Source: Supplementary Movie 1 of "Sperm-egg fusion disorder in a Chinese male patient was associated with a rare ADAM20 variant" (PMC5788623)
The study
The authors examine a 28-year-old man from an infertile couple whose semen examination had been reported as normal. They observe his sperm with human eggs during assisted reproduction, search for a genetic cause by whole-exome sequencing, and immunostain his sperm.

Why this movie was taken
It records the clinical in vitro fertilization procedure, in which the patient's spermatozoa are put together with an oocyte. It is a single-panel transmitted-light recording, 640 by 480 pixels, with no fluorescent marker, so colour reports nothing specific. The large round cell is the human oocyte; the paper also speaks of the zona pellucida (the egg's outer coat), the perivitelline space beneath it, cumulus cells and sperm, but nothing is labelled in the frames. Not stated: whether the egg is from the patient's wife or a third-party donor, whether the same egg is shown throughout, the time after insemination, the frame interval and the scale. The file has 2309 frames.

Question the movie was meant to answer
How do the patient's spermatozoa interact with the oocyte during in vitro fertilization?

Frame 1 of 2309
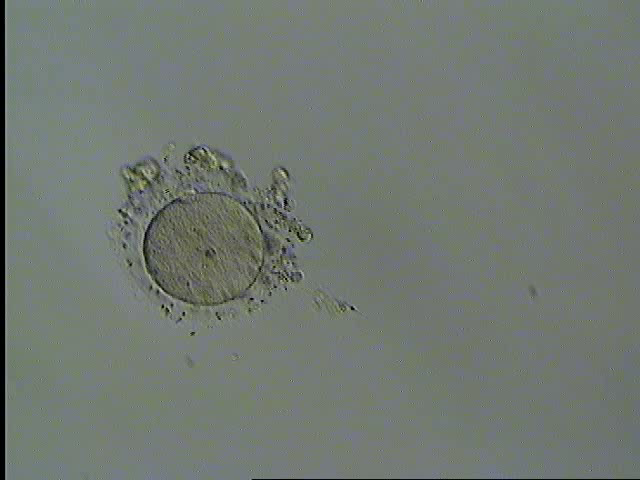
The system is a human oocyte meeting sperm in a dish, and the movie asks how far the patient's sperm get. Normally, capacitated sperm push through the cumulus, bind the zona pellucida, undergo the acrosome reaction and drive through the coat with vigorous tail beating. In the perivitelline space, sperm IZUMO1 binds egg JUNO and the membranes fuse. The egg then releases cortical granules that modify the zona and help block further sperm. A semen examination reported as normal does not test these later steps.

Here the oocyte is round and intact, with evenly granular cytoplasm and a sharp margin. I see no germinal vesicle, pronuclei or clear polar body, so its meiotic stage and fertilization status remain open; the small central spot could be an inclusion or something lying above or below the egg. Most of the cumulus is gone, leaving rounded clumps along part of the surface. Many small dark bodies lie in the pale surrounding zone, probably sperm heads at the zona, though some may be cumulus debris. The surrounding medium is almost empty, with only a few blurred specks, so any sperm present are concentrated at the egg. One still frame cannot show whether they are moving, bound to the zona's surface, or already beneath it.

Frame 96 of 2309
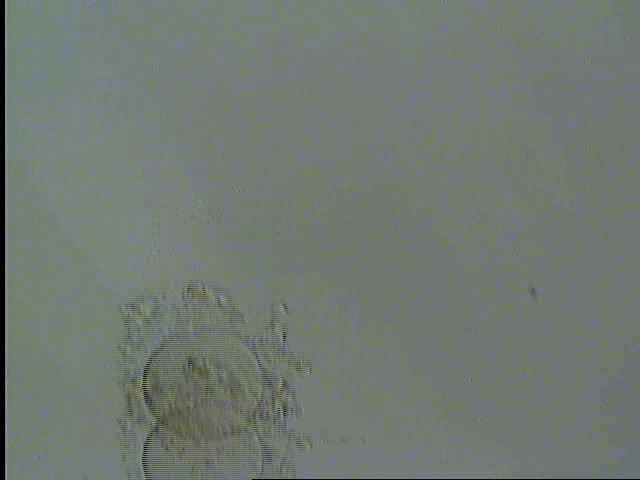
The egg and its coat stayed essentially unchanged while a few nearby cells moved. Most of the dark bodies in the pale zone kept their positions through frame 89, as expected of sperm heads held at the zona, though immotile sperm or cumulus debris would look the same. One sperm-sized body behaves differently: pressed against the egg's margin under a cumulus clump, it changes place repeatedly along the plasma membrane. It is probably a live sperm, and its position close to the membrane makes me consider the perivitelline space, but clump and egg overlap here and its depth is uncertain.

Just outside the coat, one small body shifts back and forth by less than a tenth of the egg's diameter and changes shape, probably a sperm beating without making progress. The dark body at the tip of the wispy strand moves slowly outward, which could be a weakly swimming sperm or drift. Nothing shows fusion or activation.

At frame 96 the doubled outline comes from the specimen being moved during exposure, not from cleavage. The blurred specks beside and below the egg did not move with it, so they are probably dirt in the optics, not the possible sperm I allowed for earlier.

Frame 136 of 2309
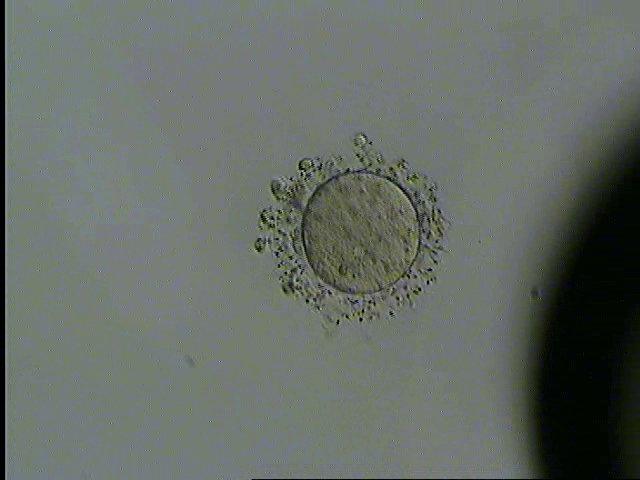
The egg now in view is probably a second oocyte: the field was moved across the dish, and this one lacks the earlier wispy strand and carries its rounded cumulus clumps mainly along one side. If so, the crowding at the coat is not peculiar to one egg. Small dark bodies, many elongated like sperm heads, surround it almost completely, and a few fine lines projecting from the rim could be tails. The pattern fits sperm reaching and attaching to the zona, which would place any block after binding, but this view cannot separate bound sperm from sperm within the coat or beneath it.

The oocyte keeps a smooth, round outline, with one vacuole-like inclusion and no clear pronuclei or polar body, so I see no evidence of fertilization. Its displacement and doubled outlines come from handling, so sperm motility cannot be judged here. The large dark curve is probably a dish or droplet edge.

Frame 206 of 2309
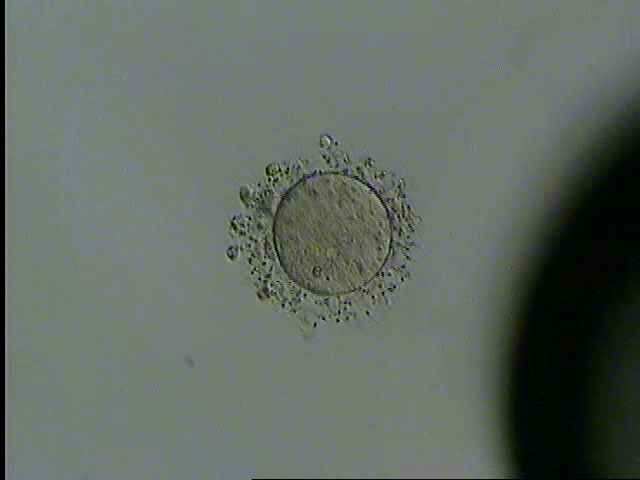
Sperm appear to have got through this oocyte's zona, because small dark bodies move in the narrow gap just outside the plasma membrane while those further out stay fixed. From frame 141 to 193 the outer bodies keep their arrangement, as sperm held at or in the zona would, whereas several bodies against the egg's margin shift along it or flicker from frame to frame. A sperm on the coat above or below could overlie the margin by chance, but there is no reason for such movement to be confined to that thin ring, so the perivitelline space is the better reading.

The oocyte and its cumulus turn together slowly, by about 3 degrees over these frames. In mouse IVF, zona-bound sperm turn eggs with their tails (PMC5335560), so live sperm are probably pushing here, although currents left by handling could contribute.

The smooth plasma membrane shows no sign of fusion or activation, though neither would necessarily be visible at this magnification. Fine projections at the rim are probably tails, with beating unresolved. The displacement at frame 206 is handling, as the dish edge moves too.

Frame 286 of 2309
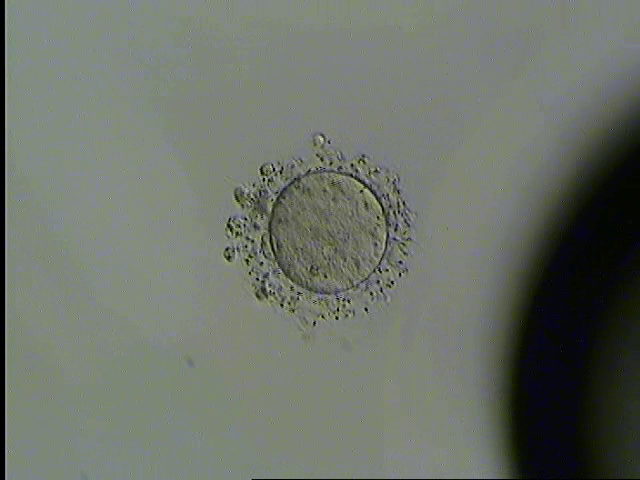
Sperm keep moving in the thin gap between this oocyte's plasma membrane and its zona, while the sperm-like bodies in the outer coat hold their pattern. Once the egg's own small motion is discounted, several dark bodies creep along the margin between frames 213 and 285, some by about a tenth of the egg's diameter, and almost nothing moves further out. That places part of the sperm beyond the zona, probably swimming in the perivitelline space without fusing; the still ones are bound or trapped in the coat.

At least one free sperm also swims in this dish: a faint body runs along the edge of the large dark curve from frame 249 to about 273, covering nearly an egg diameter. A second blurred body, noticeable just below the coat from about frame 225, only shifts slightly and could be an out-of-focus sperm or cumulus debris.

The oocyte continues to turn with its cumulus, more slowly, by about 1 to 2 degrees. Dark points near its margin may include sperm lying over it. No pronuclei or change in the plasma membrane appear, so sperm seem to reach the membrane without a visible response.

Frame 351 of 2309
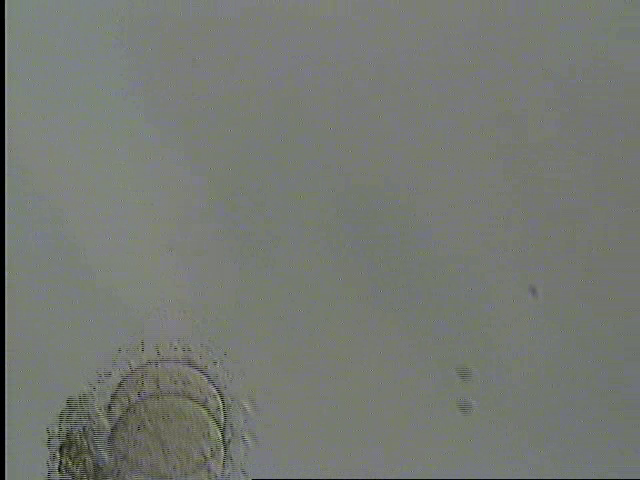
Sperm-like bodies surround at least three more oocytes, so accumulation at the coat recurs across this group of eggs, though its density varies. The operator moves to a new area, where two eggs lie together by frame 329. One carries a wedge of leftover cumulus and has many dark bodies in its coat. Its neighbour has far fewer, mostly outside a pale band that separates them from the egg's surface, which suggests that these sperm are at or near the zona's outer face. Even so, a flat projection cannot settle their depth.

Between frames 329 and 340 the field is nearly still and no body moves inward. The sparser egg has a slightly angular outline and a large, granular rounded body on one side. This is probably a cumulus clump, since it looks too large for a typical polar body. Neither egg shows clear pronuclei; their small inclusions are too small to count as such.

The pair leaves the field at about frame 345, and a different oocyte, with a much larger mass of cumulus down one side, passes through by frame 349. Its doubled outlines at frame 351 are stage movement, not cleavage.

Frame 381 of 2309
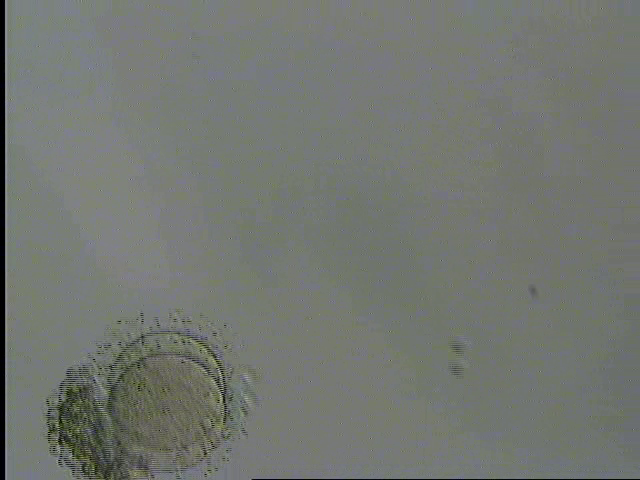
The sperm-like bodies remain closely tied to this oocyte, the one with the large cumulus mass that has just arrived rather than either egg of the earlier pair, and they stay in its coat as the dish is moved and the egg leaves and re-enters view. That supports attachment or trapping over loose accumulation. Their apparent number rises in the doubled frames, so density cannot be judged there.

The surrounding medium is nearly bare, with no swimming sperm visible in these few frames. One faint, narrow body holds still while the field is steady from frames 356 to 371 and is gone once the dish moves, so it is an immotile sperm or debris. A rounder body beside the egg also travels with it, apart from a slight drift, and is probably a loose cell or debris. Free sperm could be few here, or lie outside the focal plane.

The oocyte shows no pronuclei or cleavage, but motion blur would hide fine detail. This interval adds no evidence about zona penetration or fusion.

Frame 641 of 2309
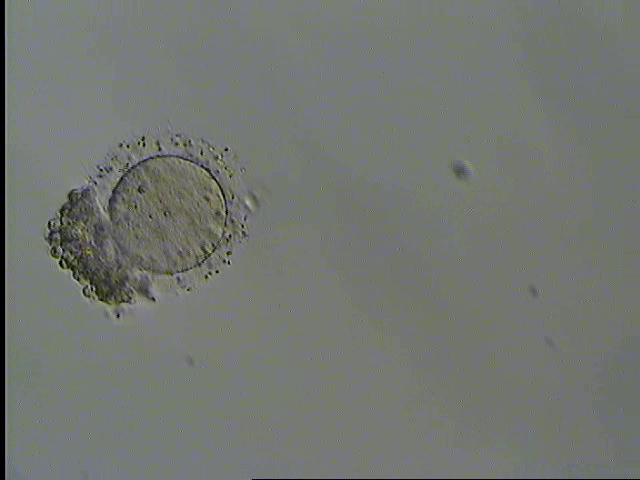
Most sperm-like bodies around this oocyte stay fixed in its coat, but a few small ones next to the plasma membrane move. The field is nearly steady from frame 424 to 641, the longest undisturbed view so far, with brief focus shifts near 500 and 560. The outer bodies neither travel inward nor leave, as bound or trapped sperm would behave. Just outside the sharp egg margin, at least two dark bodies creep along it between about frames 541 and 613, by up to roughly a tenth of the egg's diameter. They are probably sperm in the perivitelline space; because the focus shifts also alter the margin, I hold this less firmly than for the crowded egg seen from 136 to 286.

Other dark points overlying the egg's edge could be sperm above or below it, or cytoplasmic inclusions, so they do not demonstrate entry into the egg.

The oocyte stays round and does not rotate, as its coat turns by no more than half a degree; the large cumulus mass could anchor it. I see no clear polar body, pronuclei or sign of fusion. The free bodies in the medium drift or stay still and show no swimming.

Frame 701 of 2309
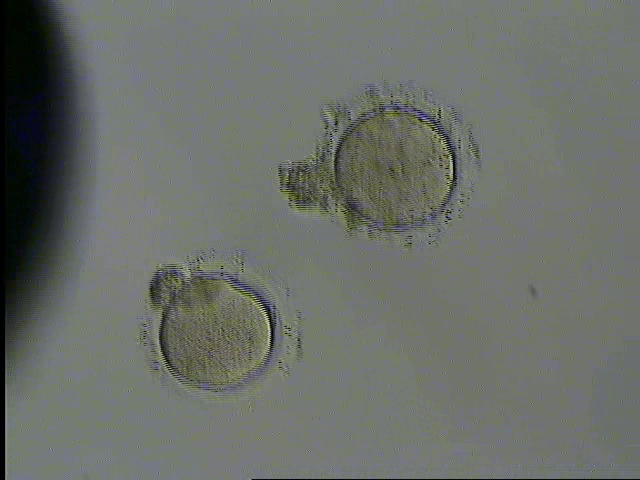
Sperm-like bodies cover the coat over the egg's face as well as around its rim. The operator moves to a pair of oocytes and, while the dish is nearly still from frames 671 to 691, shifts focus away from their mid-planes. As the margin of the egg with the cumulus tuft blurs, dozens of dark points sharpen across its face. They therefore lie at another depth, most likely as sperm heads on the zona above or below the egg. This favours attachment over entry for similar points in earlier notes, but focus alone cannot separate the zona's outer face from the perivitelline space.

The neighbour, probably the sparser egg seen earlier, carries few such points, so sperm accumulation differs between eggs. Its rounded body resolves into coarse granules, with another clump beside it, supporting leftover cumulus rather than a polar body.

The tufted egg's central spot fades as the surface sharpens, suggesting an inclusion near mid-depth. Neither egg shows clear pronuclei or cleavage; doubled outlines at frame 701 are handling.

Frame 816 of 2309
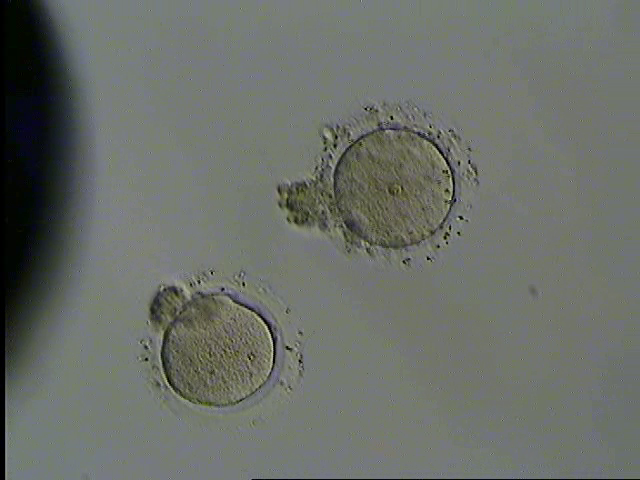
The sperm-like bodies in the outer coats stay attached or trapped, but the two eggs differ close to the membrane. Once repositioning ends, the outer arrangement holds from frame 720 to 816, apart from a brief focus shift near frame 759.

The sparser egg gives the clearest view of sperm stopped outside. With its margin sharp, most bodies lie beyond a clear band about as wide as a zona would be, including an elongated one that points roughly inward yet stays put. From frame 769 nothing moves in the gap beside its plasma membrane, so I see no evidence of penetration in this egg.

On the tufted egg, at least one small dark body just outside the plasma membrane slides a few micrometres along it and back between frames 769 and 805. It lies well inside the outer ring of still bodies, so it is probably a motile sperm in the perivitelline space, although a sperm in the inner zona is possible. Refocusing again exposes points over the egg's face while the central spot disappears, then restores that spot, supporting a mid-depth inclusion. No pronuclei, clear polar body or cleavage appear.

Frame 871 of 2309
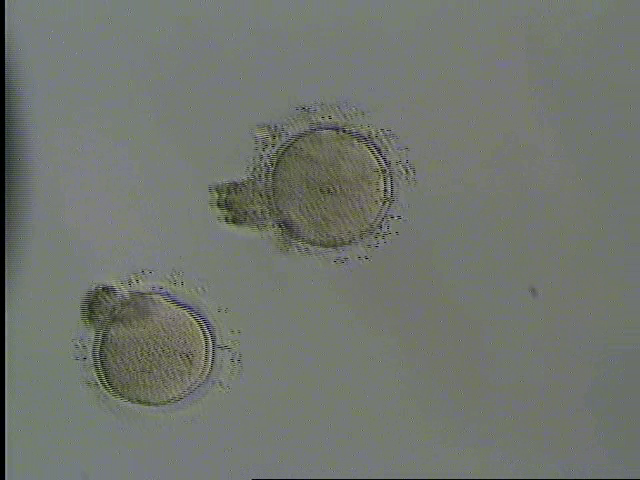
The sperm-egg system did not visibly change. The sperm-like bodies stay with both coats as the dish is shifted, held nearly still through frame 862, then moved again at frame 871. Bodies that keep their places through this handling are more likely attached to or embedded in the coat than resting loosely beside it, although the movement is too gentle to test how firmly they are held.

On the sparser egg, the elongated body pointing inward stays outside the clear band, with no measurable advance. If it is a sperm, it is oriented to penetrate but stalled, either because its tail gives too little thrust or because it cannot open the zona. The dark points just inside the tufted egg's margin also stay put, and their depth is still unknown.

Neither egg rotates relative to its cumulus remnant, and no pronuclei or cleavage appear. The doubled margins at frame 871 come from dish movement.

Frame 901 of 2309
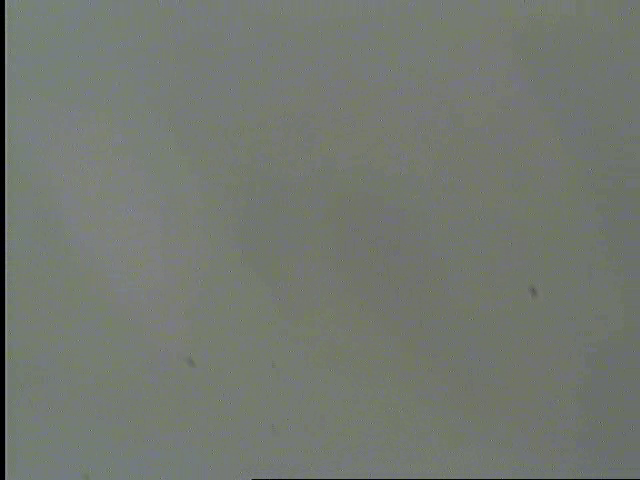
No egg is in view from frame 876 to 901, so this stretch says nothing new about zona binding, penetration or fusion. The operator has moved away from the two oocytes, and what remains is nearly featureless medium in which I see no swimming sperm. That agrees with the earlier views, where sperm-like bodies were found around the eggs and hardly anywhere else. It doesn't show that free sperm are absent or immotile, because with no cell to judge focus by, the focal plane may lie away from where they are. They may also have been rinsed off before recording.

The two clearest specks hold their places while the eggs disappear, so they are dirt in the optics, not sperm. One of them lies where the sparser egg was at frame 871. Such dirt can therefore overlie an oocyte and look like a sperm or inclusion, another reason not to read an isolated dark point over an egg as entry.

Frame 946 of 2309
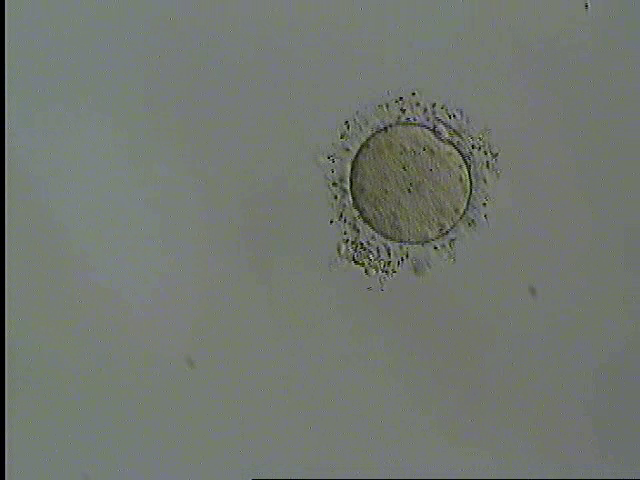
This oocyte is probably mature and waiting for a sperm to complete fertilization. It comes into view at frame 946, after empty medium through frame 939, and is probably another egg. Its margin is flattened on one side, where a small oval body lies in a narrow crescent beneath a fine arc. That fits a first polar body in the perivitelline space, with the arc marking the inner face of the zona. If so, the egg has reached metaphase II and immaturity would not explain a failure here. A surface fold or an overlying cumulus cell remains possible.

The crescent gives a landmark the earlier eggs lacked, because anything moving between the arc and the plasma membrane would be past the zona. The sperm-like bodies I can make out beside it lie outside the arc, but a single frame taken while the dish is moving could easily miss small sperm in so thin a gap, so it cannot choose between arrest at the zona and failed membrane fusion. Points over the egg's face could be sperm on the coat or inclusions. No pronuclei appear, but one frame cannot show motility or exclude recent entry.

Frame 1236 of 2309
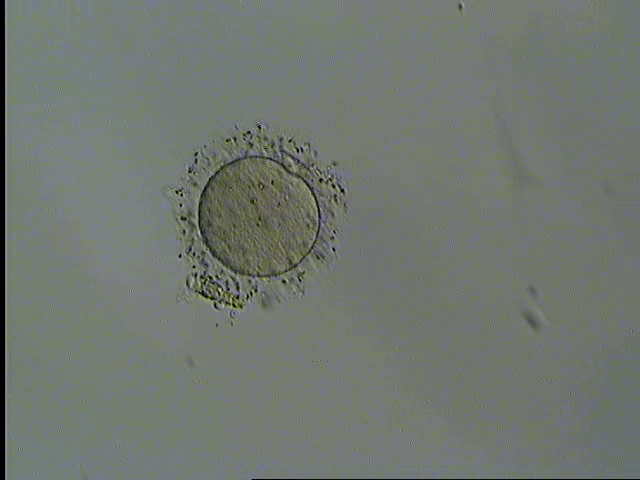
Sperm have crossed this oocyte's zona and swim in the perivitelline space without fusing. In the steady view from frame 1045 to 1236, small dark heads travel along the plasma membrane inside the ring of still bodies. One, on the side away from the polar body, slides about 40 degrees around the egg between roughly frames 1145 and 1200, then turns back. Others move beside the crescent that holds the oval body. No body in the outer coat travels. A sperm outside the zona would not follow the membrane so closely, so arrest at the zona no longer explains this egg, although many sperm do remain held further out.

The oval body sharpens with the egg's margin and stays in its crescent, as expected of a polar body, which supports metaphase II. The egg is therefore probably able to fuse, yet no pronuclei appear.

Free sperm are motile too: from frame 989 a faint body, sometimes lost from focus, swims repeated loops less than half an egg wide in the medium far from the egg. A small compact body elsewhere only drifts in a straight line and is probably immotile. The egg itself does not turn measurably.

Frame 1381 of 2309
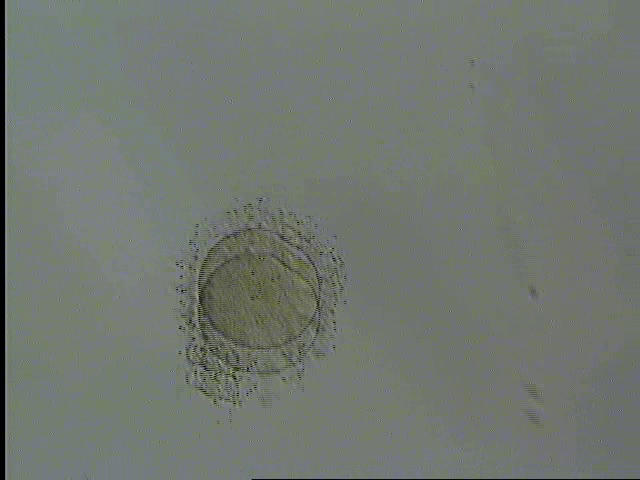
Sperm keep swimming beneath this egg's zona, along its plasma membrane, through a second long steady stretch to frame 1357. One dark head moves some 40 degrees around the margin between about frames 1275 and 1345, and others shift shorter distances, including near the crescent with the probable polar body. The bodies in the outer coat hold still over the same frames, so the egg's own movement does not explain this. These sperm already had enough thrust and zona-opening ability to get inside. What fails for them is probably attachment to the membrane or fusion with it, although an earlier, unseen fusion cannot be excluded.

The coat, inclusions, crescent and cumulus remnant keep their places and the egg does not rotate. A faint free sperm still loops and darts near the edge of the field, in changing focus, to about frame 1353.

The oocyte shows no pronuclei or second polar body, so I see no sign of activation. At frame 1381 the dish is moved and the margin doubles, so that is not cleavage. The larger blurred body in the medium moves with the dish, having held still before, so it is an immotile cell or settled debris. The small spot above it stays fixed and is dirt in the optics.

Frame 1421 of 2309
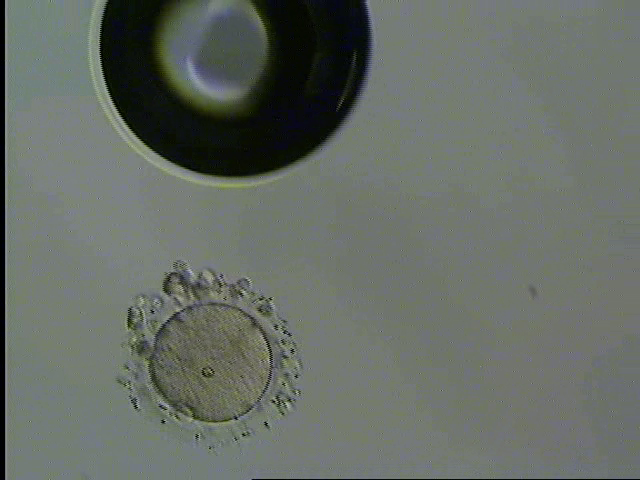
Sperm-like bodies are held around what is probably yet another oocyte, not the crowded egg of frames 136 to 286. This one has a single ring-like inclusion near its centre, large rounded cumulus cells along one side and a sparser coat, whereas the earlier egg was ringed almost completely and its inclusion lay near the margin. Accumulation at the coat therefore extends to a further egg, at lower density. From frame 1401 to 1414 the egg is nearly still and no sperm-like body moves inward. Most lie beyond a pale band just outside the plasma membrane, consistent with attachment at or within the zona, especially on the side with less cumulus.

A small oval body lies against the egg's margin opposite the main clumps. It could be a polar body or a residual cumulus cell, so maturity remains uncertain here. The paired central spots at frame 1394 are the single inclusion doubled by movement, not two pronuclei.

The large dark disc is probably an air bubble, which may also explain the dark curve I earlier called a dish or droplet edge.

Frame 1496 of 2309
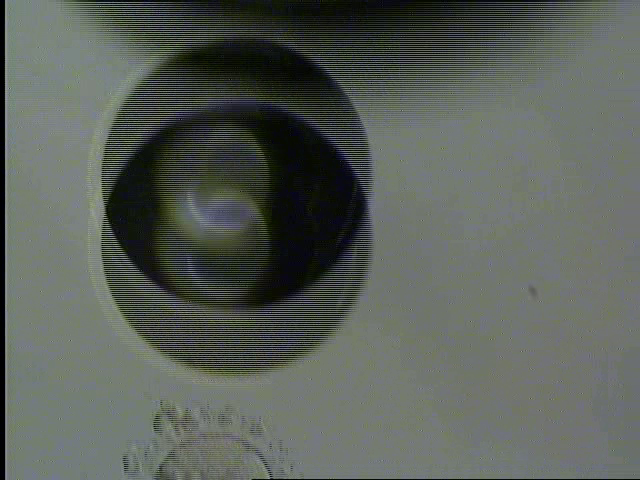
The oocyte turns steadily as one unit with its cumulus, by about 7 degrees between frames 1433 and 1489, so it is not standing still as it first appears. Stage travel only shifts an egg, so a torque must act on it. In mouse IVF, sperm bound to the zona turn eggs with their tails (PMC5335560), which makes live bound sperm a probable cause, but a current left by the last repositioning could do the same.

Once this turning is removed, the bodies beyond the pale band keep their arrangement, and I see almost none of the movement beside the plasma membrane that the more crowded eggs showed. In this egg most sperm therefore seem to remain at or in the zona, either because fewer have bound or because crossing is at an earlier stage.

Around frame 1446 the inclusion softens while dark points stand out over part of the egg's face; both changes largely reverse by frame 1459. Those points are probably sperm on the coat above or below, not sperm inside the egg. No pronuclei appear, and the small oval body at the margin may be a polar body or a cumulus cell. Frame 1496 shows only dish movement, with the egg leaving view.

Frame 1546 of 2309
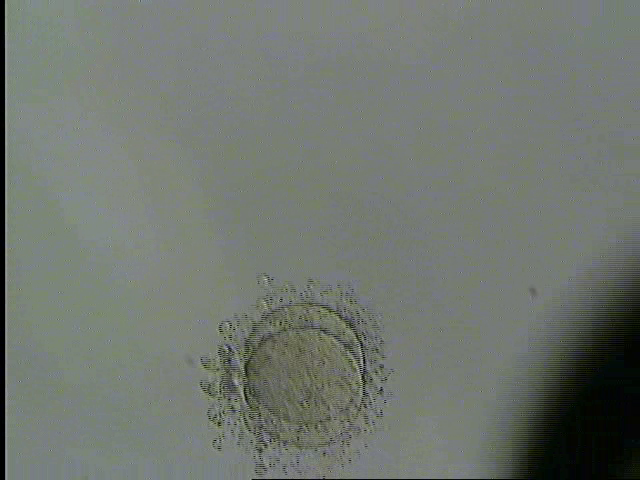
Sperm-like bodies recur at the coats of two oocytes lying together beside the bubble, so the same pattern of accumulation without visible entry extends across the group, although some of these eggs may have been seen before. The one clear view, at frame 1513, shows one egg with many dark points over its face as well as around its rim. Its neighbour has fewer, mostly beyond its margin, and a single small inclusion that is too small and solitary to suggest the two pronuclei of normal fertilization. The points over the first egg are probably sperm on the overlying coat, but without a focus change their depth is unknown.

The oocyte in view by frame 1546 is also ringed with such bodies, plus larger rounded ones on one side that are probably leftover cumulus cells. Its inner arc is a motion-doubled margin, not a perivitelline space or cleavage furrow. The dish keeps moving, so neither sperm motility nor penetration can be judged. The medium between eggs still shows no swimming sperm.

